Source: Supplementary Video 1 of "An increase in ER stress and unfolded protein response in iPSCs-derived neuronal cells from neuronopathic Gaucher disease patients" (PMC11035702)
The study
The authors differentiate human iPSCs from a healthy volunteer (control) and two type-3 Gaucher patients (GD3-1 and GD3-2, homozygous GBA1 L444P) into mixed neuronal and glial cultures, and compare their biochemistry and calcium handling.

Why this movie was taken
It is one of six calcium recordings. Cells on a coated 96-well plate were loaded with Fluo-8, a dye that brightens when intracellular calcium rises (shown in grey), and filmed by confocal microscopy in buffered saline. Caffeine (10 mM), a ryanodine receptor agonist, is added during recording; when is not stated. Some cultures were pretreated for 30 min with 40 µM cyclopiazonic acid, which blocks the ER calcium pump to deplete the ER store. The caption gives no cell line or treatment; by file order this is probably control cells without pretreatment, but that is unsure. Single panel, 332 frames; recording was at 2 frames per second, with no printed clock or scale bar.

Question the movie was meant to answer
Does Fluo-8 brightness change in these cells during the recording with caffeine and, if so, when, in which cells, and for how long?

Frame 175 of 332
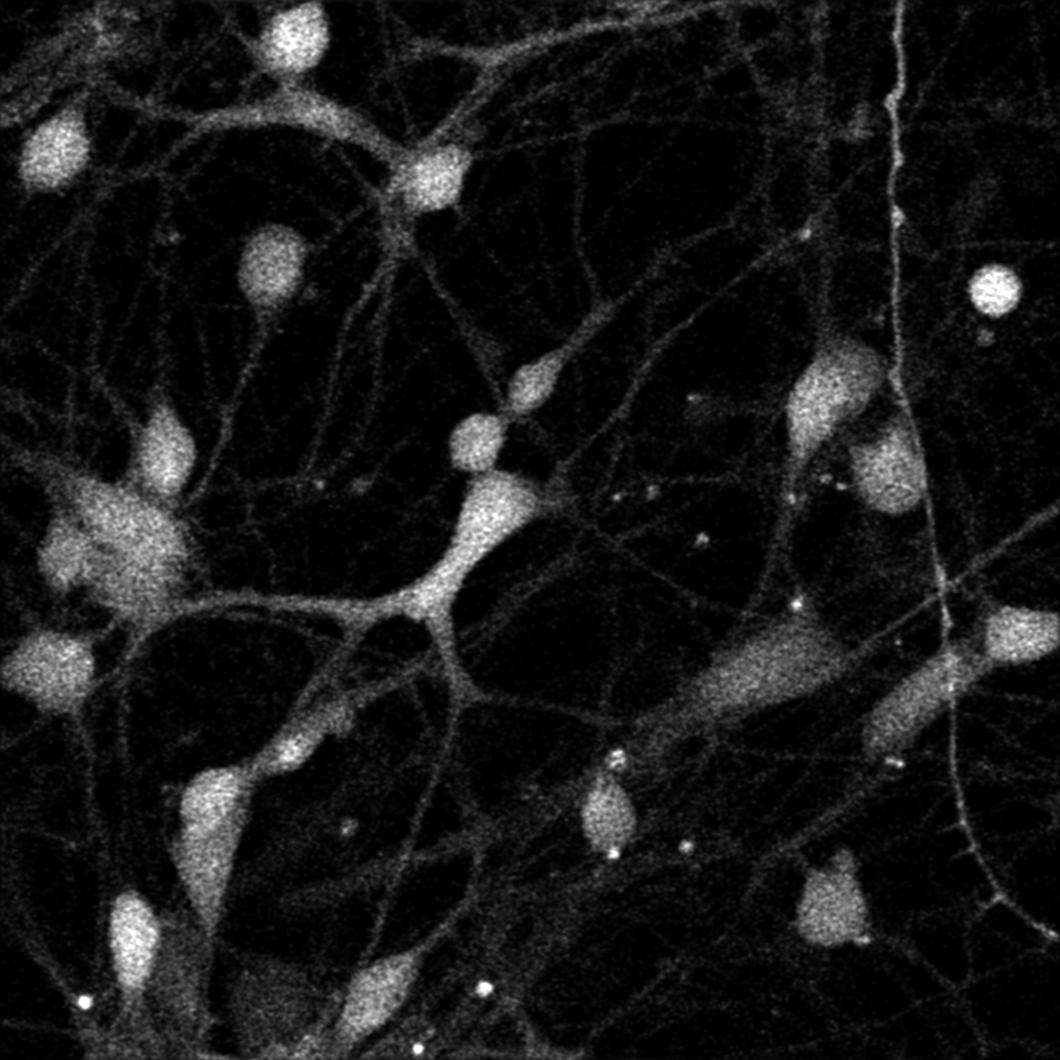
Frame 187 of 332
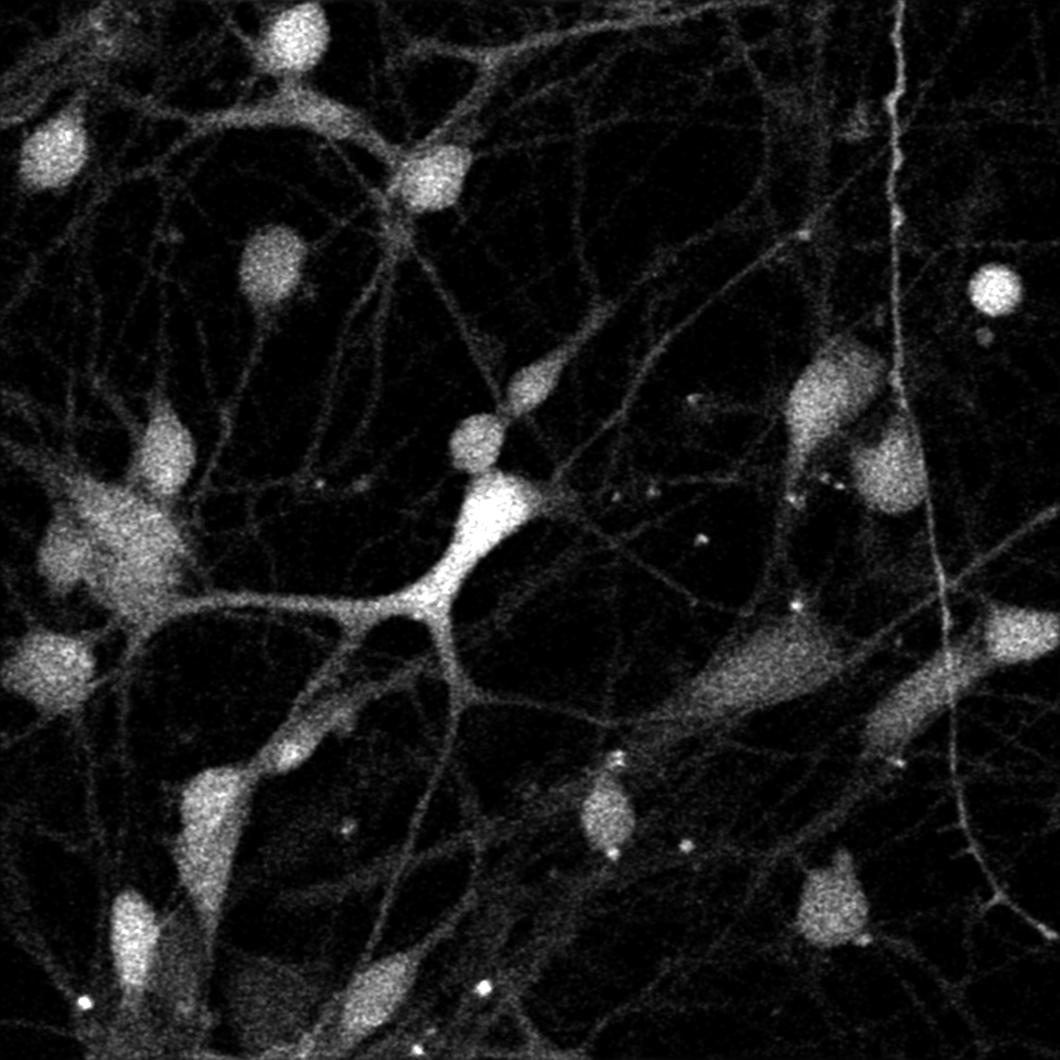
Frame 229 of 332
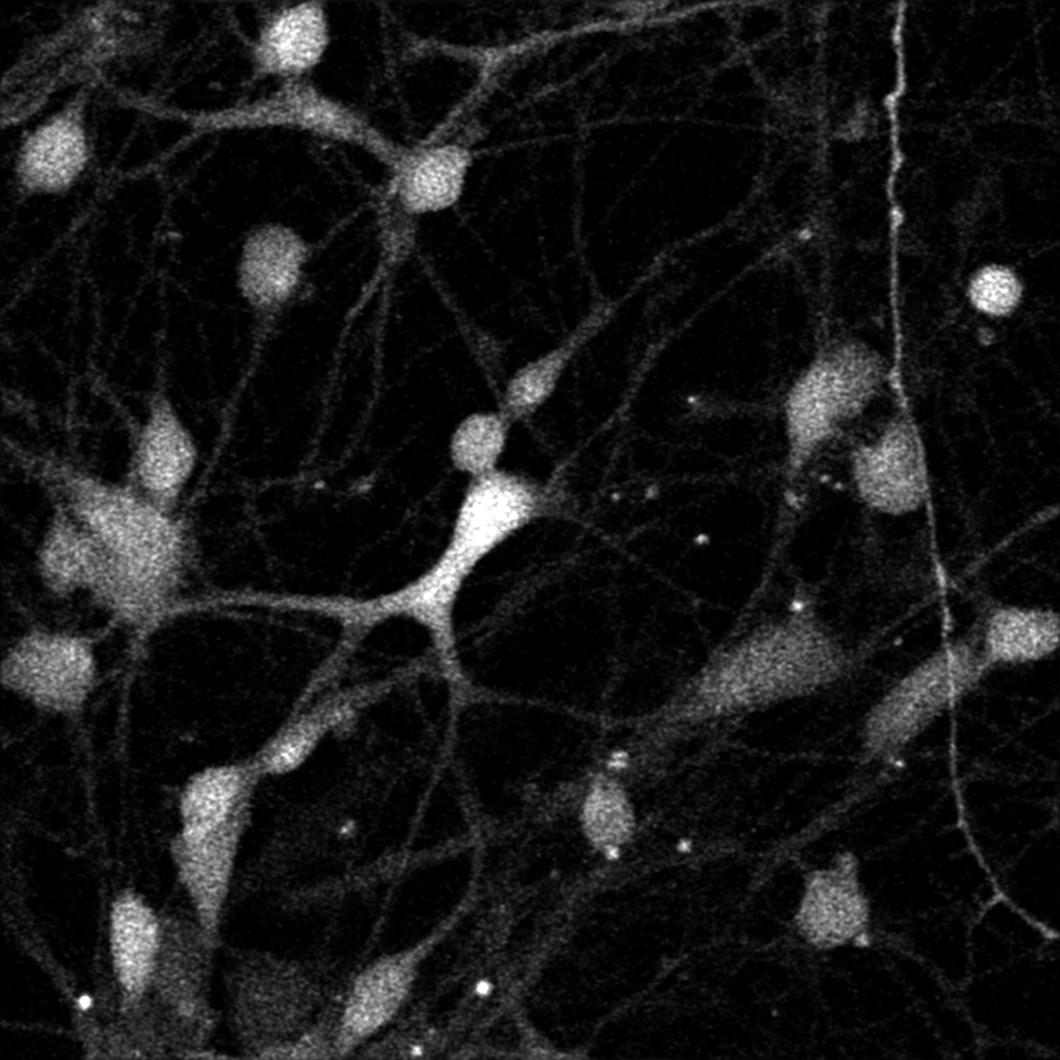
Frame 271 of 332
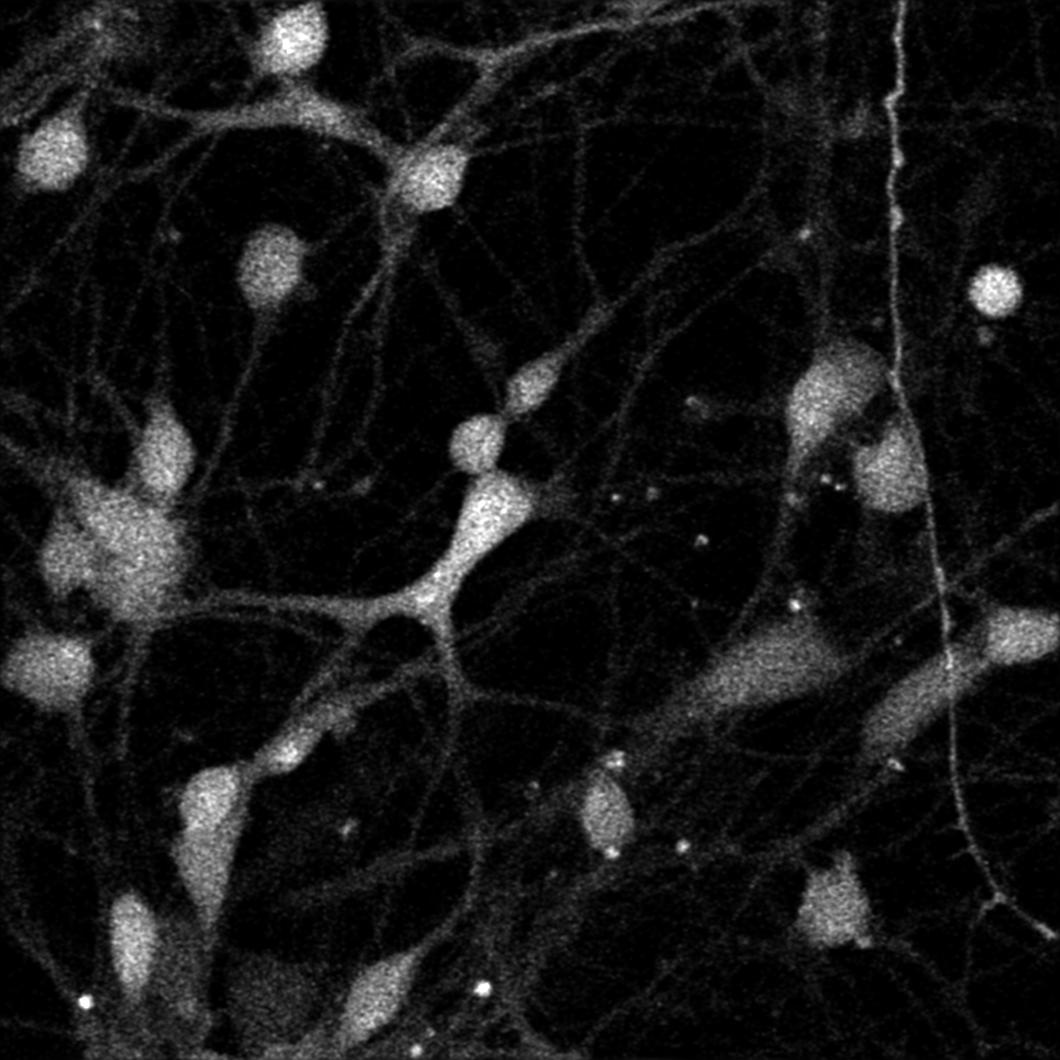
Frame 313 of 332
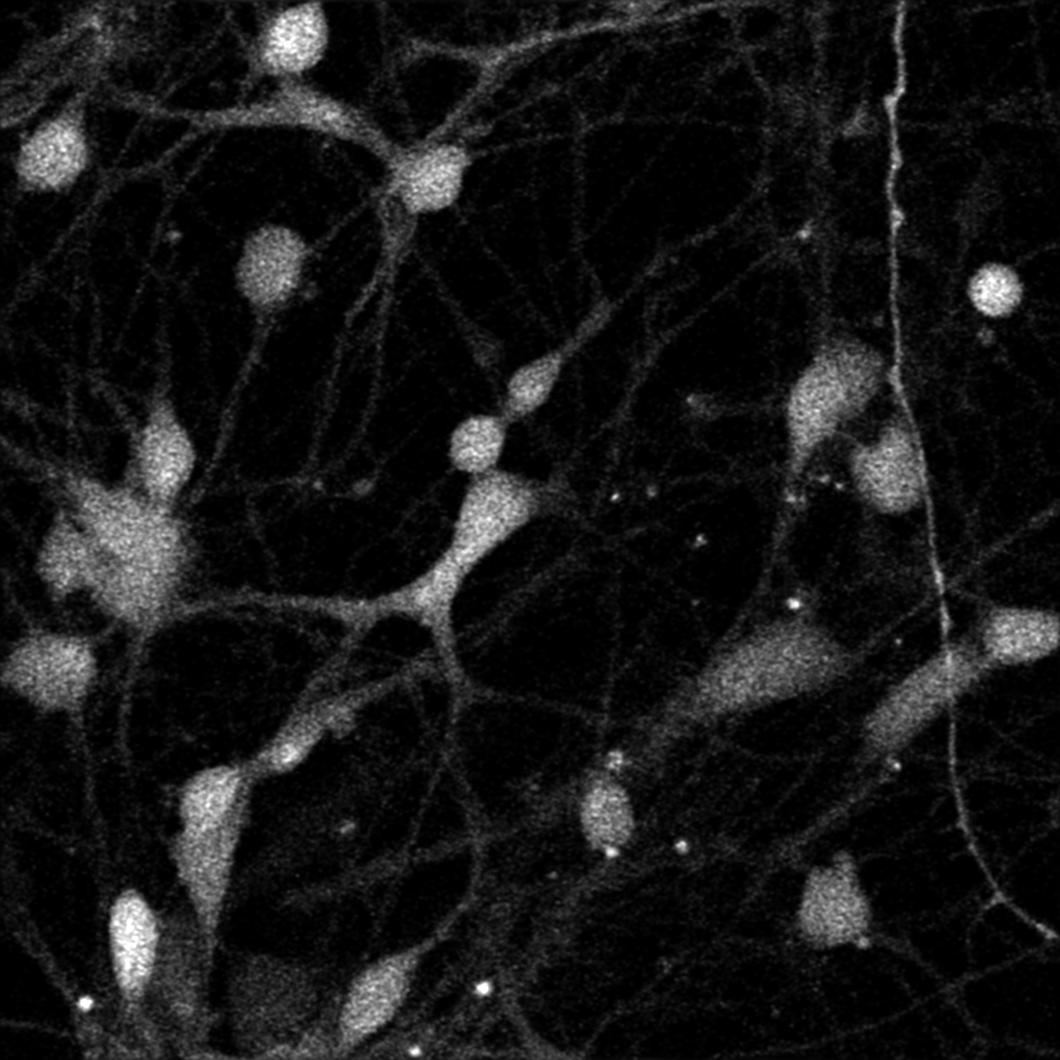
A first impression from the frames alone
A very slow, arbor-wide calcium transient more than a minute after the probable addition. The frames show a ramp of about ten seconds to near saturation, a broad top near 99 s and a decline lasting over a minute, following a weak early elevation and a fall below the starting level. A single action potential would not do this. Sustained firing, or release with delayed store refilling, are possible (inference). The delay is odd for direct caffeine gating of ryanodine receptors, which normally acts as soon as the drug arrives (established knowledge), so an indirect cause such as raised excitability, through adenosine receptor or phosphodiesterase block by caffeine, deserves a test.

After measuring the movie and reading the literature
Late slow calcium rise, already plotted by authors
One healthy-donor nerve cell brightens a second time, much more strongly and throughout its branches, about 55 to 75 seconds after caffeine; the authors already plot this very event, and its cause cannot be settled from the movies.

The cause cannot be settled here: no movie contains tetrodotoxin, calcium-free saline, ryanodine, vehicle addition or a long baseline.

The event itself is real, in one cell. The branched cell of Video 1 rises 13% when caffeine reaches the well at frames 15-17, then sinks 23% below its start while the median segment loses only 2%. Near frame 168 it ramps up over about 9.5 s to a clipped peak at frame 200 (99.5 s) and needs until about frame 322 to return. The unclipped trunk has the same shape. Thin processes across the field brighten with the soma while two adjacent cells stay flat. Drift, splices and global steps do not explain it.

The authors already plot it. Figure 4a, Control, rings this cell in red and shows both rises. The text read does not comment on the second one and counts the whole period as caffeine-induced release. The figure's time bar puts the delay at about 55 s, 2 frames per second at 75 s, so 'more than a minute' is not secure. The cell also responded at once: the late rise is a second response, not a delayed first one.

Does it repeat? Not as a pattern. Late rises of at least 0.30 occur in 2 cells of Video 1, in 0 of 100 segments of the two store-intact patient movies, where strong first responses may hide them, and in 1 of 92 segments of the three movies matched to CPA pretreatment. In Video 4, two of 38 segments do make large slow transients, but neither follows an early response, one is almost confined to the soma, and the other starts only about 17 s after addition. CPA may also be incomplete: in Video 6, 23 of 33 segments still rise a little. These cells therefore do not prove that the main event is independent of stores.

Two readings stay close. I put about 45% on a slow, single-cell event fed by calcium entry in an already active neuron, perhaps spontaneous, and about 40% on a second cycle of store release. Repeated transients under steady caffeine are known in carp retinal cells, where later peaks are smaller and come after 26 s; here the second is larger. Slow spontaneous events are known in striatal neurons and human neural stem cells. The adenosine or phosphodiesterase route is possible but untested. Baseline filming is too short to judge a spontaneous rate.

Score it low: real and striking, but already in the source figure, from one cell.

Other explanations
1) Second cycle of caffeine-evoked store release after refilling, about 40%. FOR: continuous caffeine; early response, trough, second response; of the CPA movies, 0 of 92 segments show a >=0.30 second event after an early response, while Video 1 has 2 cells; carp precedent. AGAINST: 0 of 100 segments do so in the other store-intact movies (Videos 3, 5), though strong first responses there may mask it; the second peak is much larger than the first, opposite to carp at 10 mM.
2) Purely spontaneous activity: included in the lead reading, not excluded. Baseline in Video 1 is only about 204 cell-seconds; at the late rate roughly 0.1 events are expected there (inference), so seeing 0 says nothing.
3) Adenosine-receptor or phosphodiesterase block raising excitability: 5-10%, untested.
4) Late arrival of caffeine: under 3%; the cell responds at f16.
5) Artefact: under 2%; one cell plus arbor only, and in the published trace.

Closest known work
PMC11035702 (source, opened): same cell, same event, plotted in Fig. 4a. Nothing is left as new about the event itself; only its shape, arbor extent and the lack of comment are added here.
PMC4053414 (opened, nearest outside paper): 10 mM caffeine gives repeated transients in carp horizontal cells, about 3 per 60 s, first two peaks 26 s apart, needing store-operated entry. Same: later transient during continued caffeine. Differs: faster, later peaks smaller, fish retina. It cites lower-frequency caffeine oscillations in bullfrog sympathetic neurons (that paper not opened).
PMC6927941 (opened): spontaneous slow calcium events up to about 300 s in striatal neurons under TTX, dependent on store-operated channels. Same time scale, no caffeine.
PMC5671755 (opened): spontaneous transients in over half of differentiating human midbrain stem cells, reduced but not abolished by thapsigargin.
PMC9795003, PMC11452489: abstracts only.

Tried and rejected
My first draft took the 2 CPA-matched cells as evidence that store refilling is unnecessary for this event; the recheck showed they lack an early response and one is mainly somatic, so the claim is withdrawn. A median-subtracted event detector was unreliable in Videos 3 and 5 and was replaced by one on raw traces, which does recover the visible Video 1 event. In Video 3 about 16 segments show a small simultaneous rise near f235 (0.11-0.22), cause not examined and not counted as this pattern. One run failed part-way and was repeated. A global brightness step, late drug arrival and a network-wide event were rejected. Baseline rate could not be tested for lack of pre-addition time.

